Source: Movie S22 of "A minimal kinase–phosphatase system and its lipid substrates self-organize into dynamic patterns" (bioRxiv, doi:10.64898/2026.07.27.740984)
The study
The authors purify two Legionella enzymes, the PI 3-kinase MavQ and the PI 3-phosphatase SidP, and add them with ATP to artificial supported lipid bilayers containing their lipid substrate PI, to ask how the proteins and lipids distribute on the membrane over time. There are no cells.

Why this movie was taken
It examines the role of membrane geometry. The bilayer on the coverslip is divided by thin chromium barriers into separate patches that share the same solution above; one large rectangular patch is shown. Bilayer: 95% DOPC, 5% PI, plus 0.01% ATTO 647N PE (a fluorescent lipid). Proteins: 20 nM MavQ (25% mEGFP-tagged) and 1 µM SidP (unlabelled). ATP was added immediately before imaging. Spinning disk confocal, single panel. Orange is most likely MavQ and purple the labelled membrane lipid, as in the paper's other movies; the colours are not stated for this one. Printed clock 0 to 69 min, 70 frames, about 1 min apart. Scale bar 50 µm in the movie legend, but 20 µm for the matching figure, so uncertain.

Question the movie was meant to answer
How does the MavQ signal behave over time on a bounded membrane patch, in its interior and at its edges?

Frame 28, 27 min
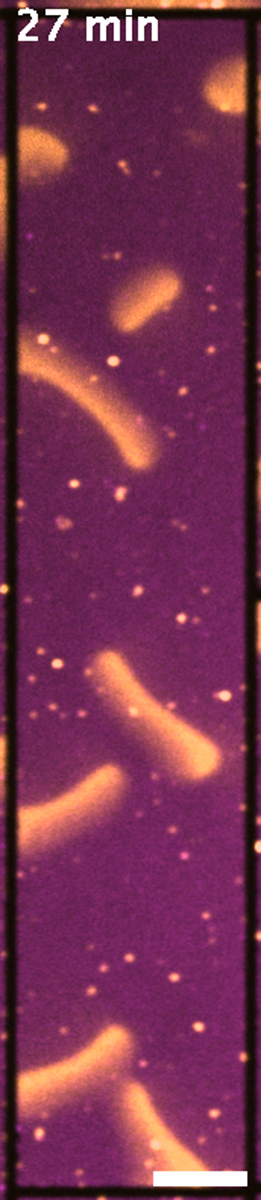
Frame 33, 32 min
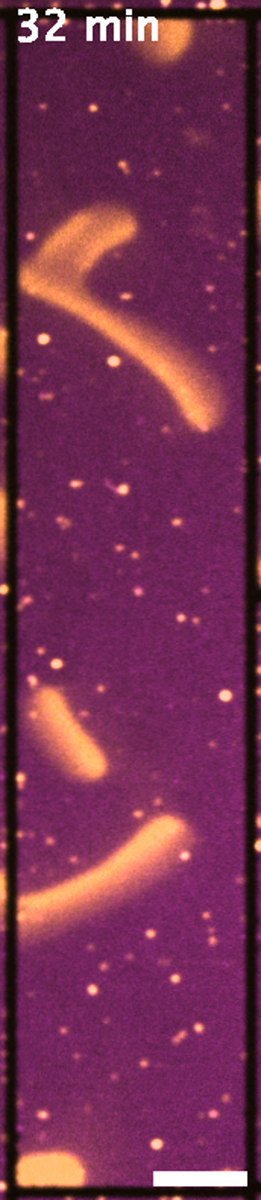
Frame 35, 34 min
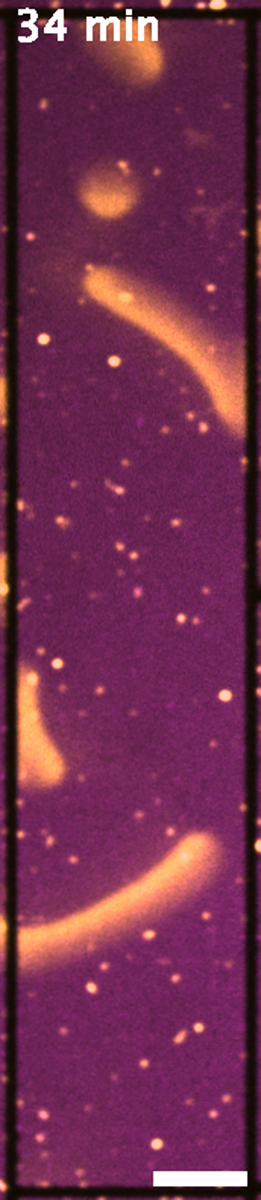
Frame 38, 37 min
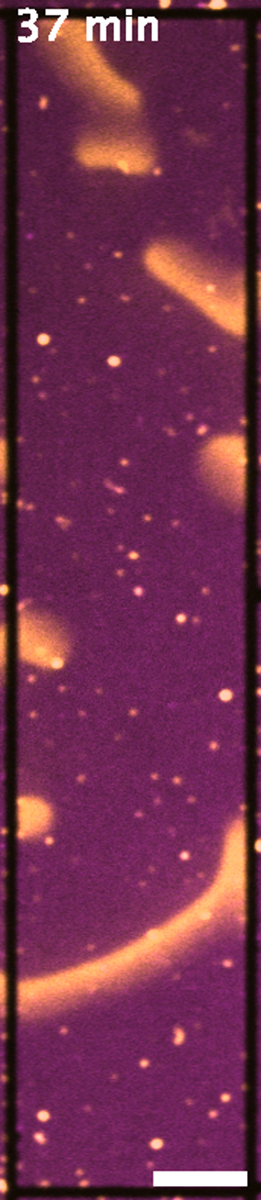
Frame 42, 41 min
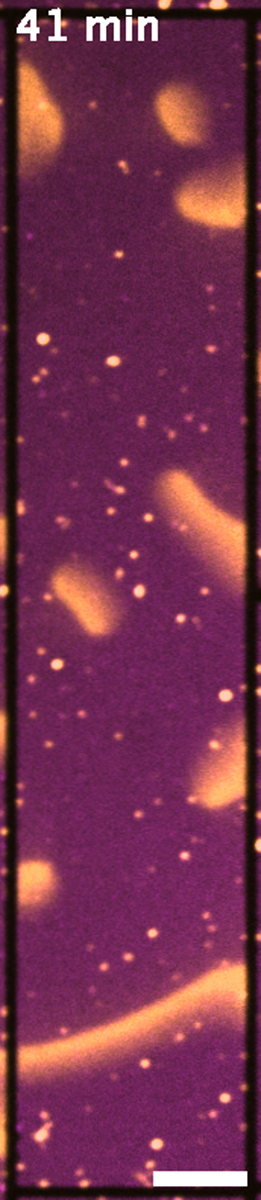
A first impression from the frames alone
Single puncta load MavQ as a wave passes, keep it for minutes after the wave leaves, then lose it quickly, repeatedly. Seen: the wall-side punctum shows mostly lipid label at 15-27 min, looks mixed as a wave reaches it at 29-31 min, stays bright in MavQ on bare bilayer at 32-34 min, fades at 35 and is lipid-only by 37. It repeats this at 44-51 min (off by 53) and 63-68 min (off by 69), outlasting the wave by roughly 3-6 min. Two other fixed puncta also light up behind waves: one at 34-35 min and again at 53-55 min, another at 19-21, 37 and 65-67 min. Inference: these may be adhered vesicles with their own PI pool. Each would be a tiny reactor triggered by the wave but switching off on its own clock, with MavQ, SidP or PI3P reaching it through solution or close contact. The earlier notes treat puncta only as stationary landmarks. Caveats: the first punctum was already MavQ-positive from 0 to 13 min and turned off about when a wave passed, so a wave may not be the only trigger. Identity and lipid continuity are unknown.

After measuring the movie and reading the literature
Some membrane specks light up behind enzyme waves
On an artificial membrane, some fixed lipid-rich specks gain the enzyme MavQ as a travelling MavQ wave passes, keep it for a few minutes and then lose it; this happened at 22 of 55 wave passages over specks that were empty beforehand, about twice the chance number, although specks also switch with no wave.

MavQ waves travel over a bilayer that also carries small bright specks. The first reader said that one speck by the left wall loads MavQ when a wave passes, keeps it for minutes and loses it quickly, repeatedly. For that speck this holds at 3 of 3 passages that met it empty. It stays in place with lipid label present, gains MavQ of about one wave crest, keeps it for 3-5 frames and falls by about 90% in one frame in two episodes and over about two in the third. An earlier wave ended with it off, and its 0-13 min signal may include a second particle.

How general is it? Among 29 lipid-selected, mostly quiet specks, 22 of 55 passages over an empty speck were followed by a loaded one, against 11.2+/-2.9 total such events by chance. Thirty-three were not. Seven of 29 specks did it more than once. The corral movie S23 gives 8 of 41 passages against 3.1. Three results weigh against a simple trigger: 23 specks' switch-ons came on bare bilayer with no wave; broader sets showed no significant rise in mean MavQ after waves; and the significant set was chosen after those. The enrichment is therefore exploratory, with partial replication.

Loading time differs between specks. In six looked at closely, 5 of 11 passages show loading only once the wave has left, all in two specks; 4 rise in the last wave frame and 2 earlier. The level when on is steady in 10 of 20 specks.

The favoured account is leftover vesicles or folds with a low and a high MavQ state, made more likely to go high by a wave. What is seen is the switching and its enrichment around waves. Vesicle identity, PI content, SidP action, lipid continuity and causation are untested. The reader's 'own clock' is not supported: dwell ranges 0-9 frames and is not significantly speck-specific (p 0.27), while the on state weakly follows nearby residual MavQ (AUC 0.60 against 0.50). A frozen-compression artefact is unlikely.

The passages read in the paper and supplement do not mention the specks; Fig. 4 uses this movie for wave reflection. The nearest opened work is size-dependent bistability of lipid kinase-phosphatase pairs in corrals. What is left as new is recurrent speck switching enriched at passing waves. Decisive tests are FRAP of the speck lipid, faster two-channel imaging, and added vesicles with and without PI.

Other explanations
1. Tail-following site, about 0.22: a high-affinity site stays loaded while MavQ or PI3P left behind is above a threshold. For: AUC 0.60 in 21 puncta; (670,133) switched off twice at a similar tail (0.049 to 0.030; 0.049 to 0.032). Against: its first switch-off, and many others, occurred near zero residual. Timer and tail threshold are not separable, since the delay is also the same.
2. Independent switching or landing particles coinciding with waves, about 0.2. For: 23 bare switch-ons, null mean change in 99 and in four lipid-picked sets. Against: 22 v 11.2, 8 v 3.1 in S23, fixed wall centroid.
3. Compression or display artefact, about 0.05. Against: pixels keep changing in ON frames in 4 of 4 puncta tested; no after-glow at 400 random positions; OFF frames differ between puncta. Raw data not available.
4. Focus or bleaching, about 0.03. Against: lipid signal persists and MavQ returns.

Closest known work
Nearest opened: PMC8617498 (passages): competing PIP5K and OCRL on chromium corrals give size-dependent bistable outcomes. Same: lipid kinase-phosphatase pair, small membrane areas with two states. Left as new: recurrent switching of puncta enriched at wave passages.
PMC13483921, the source (passages by DOI): cooperative MavQ binding and all-or-none bead loading in AMPPNP. Differs: no wave and no repeated unloading.
PMC7986748 (passages): flat vesicles change area in synchrony with MinD oscillations. Same: extra membrane responding to a protein pattern. Differs: mechanical and synchronous.
PMC7279886, PMC9470164, PMC8479871: search abstracts only, not opened.

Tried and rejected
Wrong wave colour patch in a check (scale arbitrary), rebuilt in a check. First detector returned thousands of non-peaks. MavQ-selected set and four lipid sets showed no significant rise in mean MavQ after waves; the significant set was chosen after seeing these, so its p value is exploratory. Own clock: p 0.27. Frozen-block artefact: not supported. My first claim that puncta in general load at the rear was rejected on recount: 5 of 11 passages, in two puncta. Not run: the same timing count in all 29 puncta, and punctum counts in S15 and S3.

